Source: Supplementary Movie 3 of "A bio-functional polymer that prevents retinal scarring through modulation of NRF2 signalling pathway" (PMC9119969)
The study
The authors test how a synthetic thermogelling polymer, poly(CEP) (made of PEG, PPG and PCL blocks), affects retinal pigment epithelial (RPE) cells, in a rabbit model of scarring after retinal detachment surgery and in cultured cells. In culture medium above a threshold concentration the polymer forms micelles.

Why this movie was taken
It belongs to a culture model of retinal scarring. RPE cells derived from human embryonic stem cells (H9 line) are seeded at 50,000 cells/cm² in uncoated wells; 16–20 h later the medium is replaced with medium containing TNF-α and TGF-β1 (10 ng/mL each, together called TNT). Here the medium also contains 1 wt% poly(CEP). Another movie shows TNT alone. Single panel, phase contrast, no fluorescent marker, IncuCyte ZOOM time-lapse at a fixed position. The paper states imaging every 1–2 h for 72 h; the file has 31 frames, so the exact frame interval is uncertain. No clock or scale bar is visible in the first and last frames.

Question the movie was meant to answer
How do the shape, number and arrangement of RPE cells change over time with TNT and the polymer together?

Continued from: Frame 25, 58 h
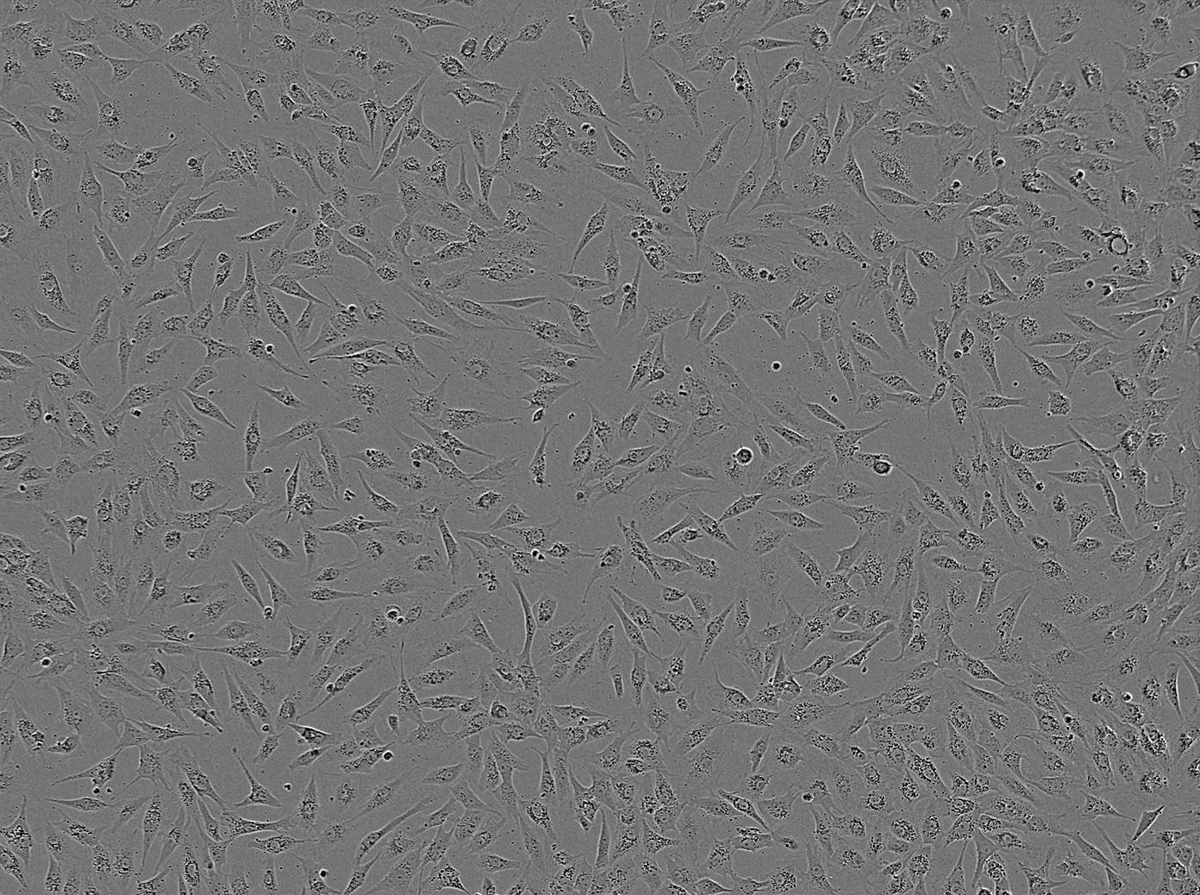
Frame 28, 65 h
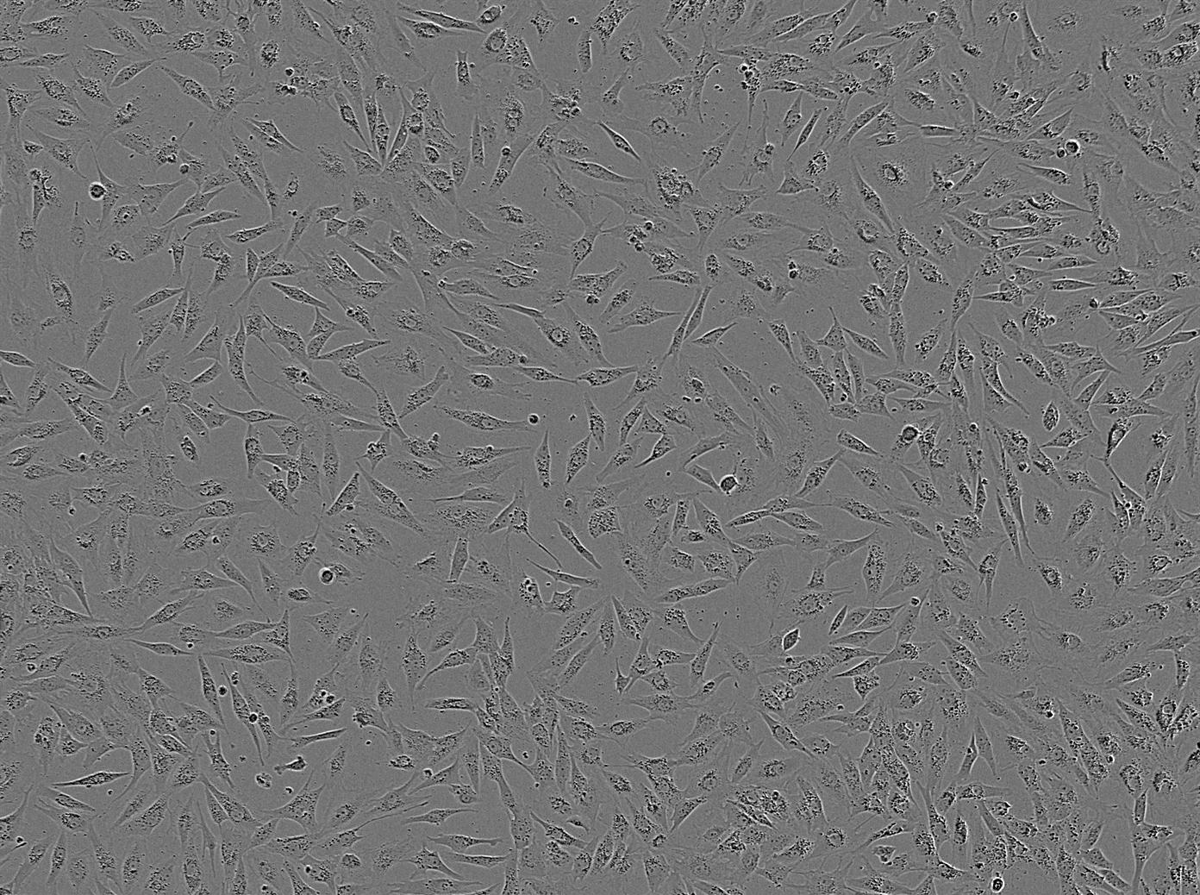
The RPE cells hold their flat, dispersed state and refine their shape: more of them lengthen and line up with neighbours. At the right, long spindles lie nearly parallel by 62–65 h, and in the upper right a crowded group becomes a looser stack of parallel spindles. Stress fibres and mutual contact guidance probably favour this alignment, which stays local, since broad polygons persist between the spindles.

Attachment can be lost and regained within hours. In the upper middle, a spindle at 58 h is a bright sphere at 60 h, and by 62 h flat granular cytoplasm occupies its place; a pause in adhesion or a division are both possible, though no clear daughter pair follows. At the far left, a compact cell with tapered ends at 62 h is a sphere by 65 h, still tethered by a process. The two spheres from 46 h behave differently: one remains round and only looks angular where it touches a flat granular cell, and the other stays round with granular cytoplasm about it. Neither has clearly re-spread. The large ring near the right edge shrinks step by step from 58 to 65 h within its granular cell, as expected for a vacuole losing fluid.

No continuous sheet or contractile aggregate has formed.

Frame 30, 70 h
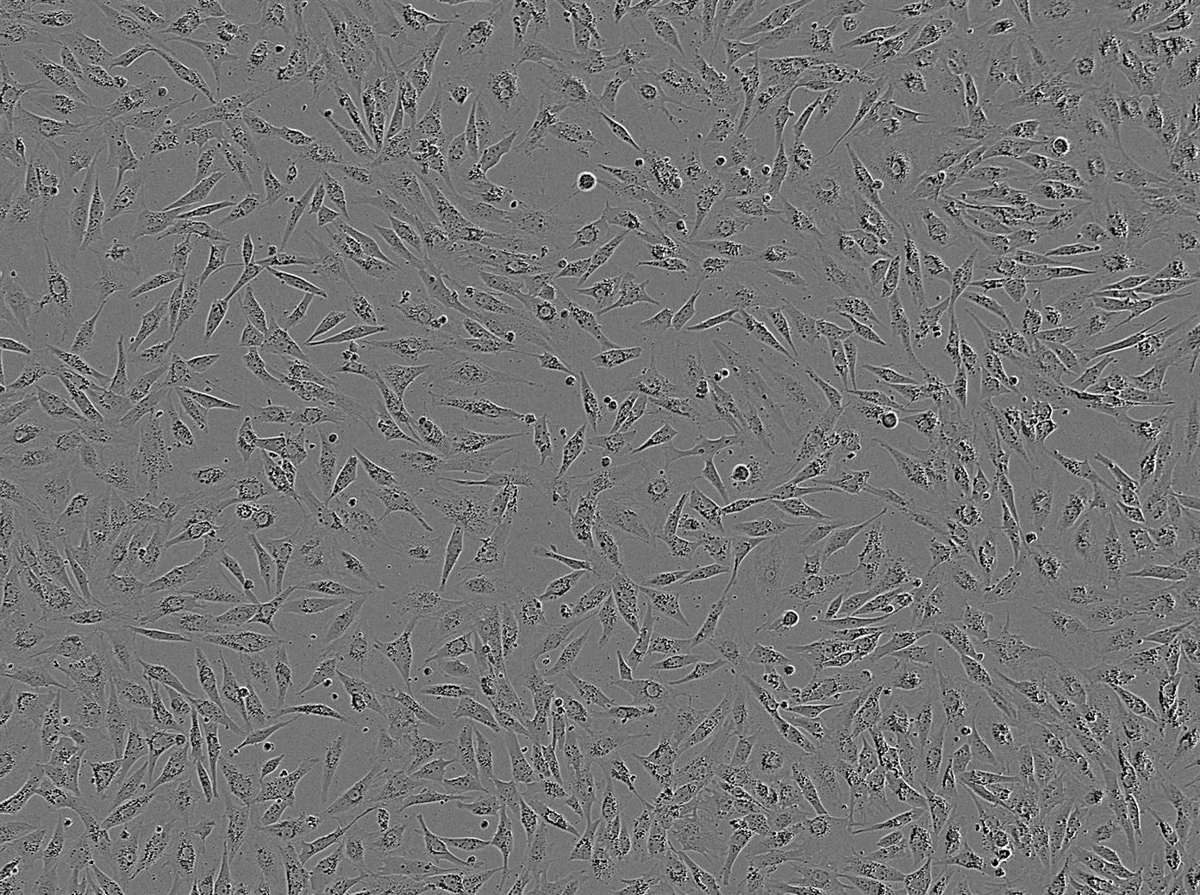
The RPE cells hold their flat, spread state, with changes limited to local alignment and a few losses of grip. At the right, spindles draw closer into two tight parallel stacks by 70 h, probably through contact guidance and stress-fibre tension, while the very broad cell beside the upper stack stays put. Below these, a few neighbouring cells shorten into a compact, granular clump between 67 and 70 h, so contractility can still locally exceed adhesion.

Rounding also continues. The long-lasting sphere is still round at 70 h, about a day after it formed, which all but rules out ordinary mitosis and favours a detached, arrested or dying cell. The other early sphere, surrounded by granular cytoplasm at 67 h, lies clear beside a granular cell at 70 h, which fits a round cell resting on a neighbour. A dark oval cell in the right half also rounds up. The bright sphere at the far left leaves its place by 67 h; a similar one trailing a thin process stands closer to the field edge then and is gone by 70 h, so the cell may have come loose and moved, though this link is uncertain. A new sphere stands in the upper middle at 70 h.

Near the end, polygons and spindles still coexist at high occupancy, without a sheet or large contracted aggregate.

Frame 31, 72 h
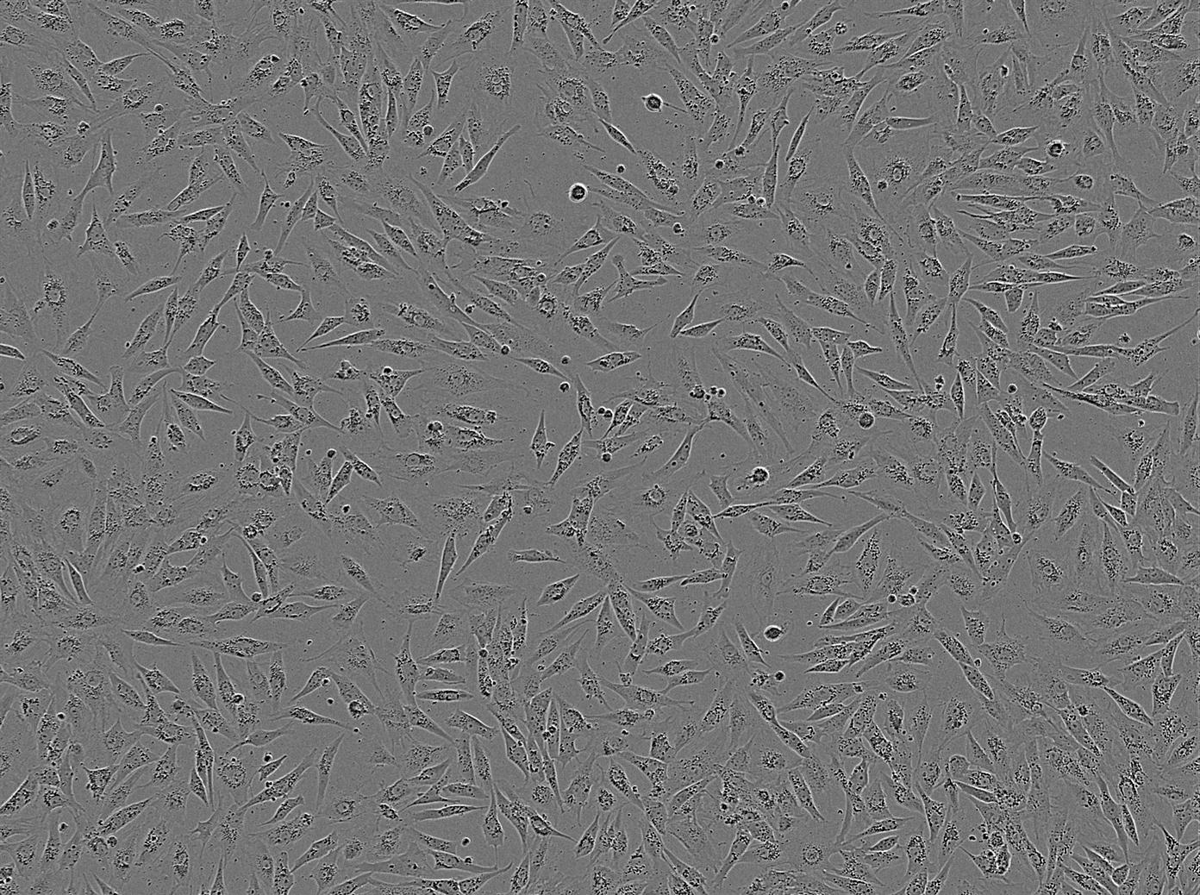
The RPE cells end the movie flat and spread, still remodelling locally. The granular clump that had tightened below the right-hand spindle stacks reopens by 72 h, and one of its cells now hangs below a compact neighbour as a narrow spindle. That contraction was therefore transient, and adhesion and protrusion probably regained the upper hand over actomyosin tension. The nearby spindles stay aligned, one now meeting a star-shaped cell that sends out a long process, while the very broad cell beside the upper stack holds its place.

Rounding continues in a few cells: the sphere in the upper middle persists, and a ring-like cell near it becomes a second bright sphere. Mitosis, detachment and death all remain possible for these. The two spheres that formed by 46 h are still round, so they did not complete a normal division.

Over 72 h, compact clumps became a crowded mix of spindles and polygons, without a continuous sheet or large contracted aggregate. In the companion TNT-alone movie, by contrast, cells cover most of the field by about 42 h, draw into radiating foci from about 50 to 60 h and collapse into dense clumps by 72 h. The shapes here suggest partial mesenchymal change without that collective contraction, but markers would be needed to prove it.

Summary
RPE cells are normally held in a quiet sheet by junctions, polarity and basement membrane. Without that support, adhesion, contractility and cytokine signalling determine their shape. Here they had TNF-α, TGF-β1 and poly(CEP). At 0 h most were round singles or clumps, barely attached. From 2 to 12 h many spread, probably through integrin adhesion and actin protrusion, and clumps flattened into islands. From 12 to 22 h neighbours joined and separated repeatedly, with little net travel. By 29 h cells had lengthened and linked islands into branching chains, many of them temporary. From about 34 to 50 h clumps opened into flat spindles and polygons and bare plastic shrank, as traction probably overtook cohesion. From 58 to 72 h the crowded population mostly held its state, aligning locally while a few cells rounded. Neither a continuous epithelium nor large contracted aggregates formed. Later elongation fits partial mesenchymal change, but ordinary spreading contributes and markers are absent.

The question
Shape and arrangement are clear: round singles and clumps (0 h) become small islands (12 h), linked chains (29 h), then a crowded, locally aligned mix of spindles and polygons (50 and 72 h). Cells and their margins cover roughly a third of the field until 29 h, then about 60% by 50 h and 65–70% by 65–72 h. Number changes little: hand counts in two sample areas gave about 90 cells at 31 h and 97 at 72 h, within counting error. The filling is therefore mainly spreading and unpacking, not growth, and no division was followed to daughters, though brief mitoses could be missed. The companion TNT-alone movie differs strongly. Its cells reach about 60% coverage by 28 h and 85% by 42–49 h, gather into radiating foci from about 50 to 60 h, then tear into dense clumps, leaving about 40% covered at 70 h. With polymer, spreading is thus slower and the collective contraction does not occur within 72 h. Each condition is one field and the TNT-alone field starts slightly denser, so the size of the effect needs replicates; what the polymer does inside the cell is not shown.

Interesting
First, cytokine-driven clumping appears only after cells become crowded and overlap in TNT alone, as in ARPE-19 cells, which pile into aggregates after 48–72 h with TNF-α and TGF-β2 [PMC5515442]. Poly(CEP) might block contraction itself, or merely delay the crowding that precedes it. I am confident of the difference, not of this cause. Following polymer-treated cells for longer, from higher seeding density, would separate the two.

Second, clumps disperse into fairly even spacing without long-range migration, and spindles align locally. Contact repulsion, traction and contact guidance could together produce this. I am confident of the pattern, not of its cause. Tracking nuclei, measuring local alignment, and perturbing cadherin or myosin would separate these.

Third, rounding has different outcomes. A spindle that became a sphere at 60 h had given way to flat cytoplasm by 62 h, whereas two spheres formed by 46 h were still round at 72 h; other cells carry ring-like compartments that swell or shrink over hours. Unstable adhesion, vacuolation, engulfed material or slow death could contribute. Confidence is moderate for the outcomes, low for cause. Imaging every few minutes with chromatin, membrane, lysosome and caspase reporters would distinguish these from mitosis.

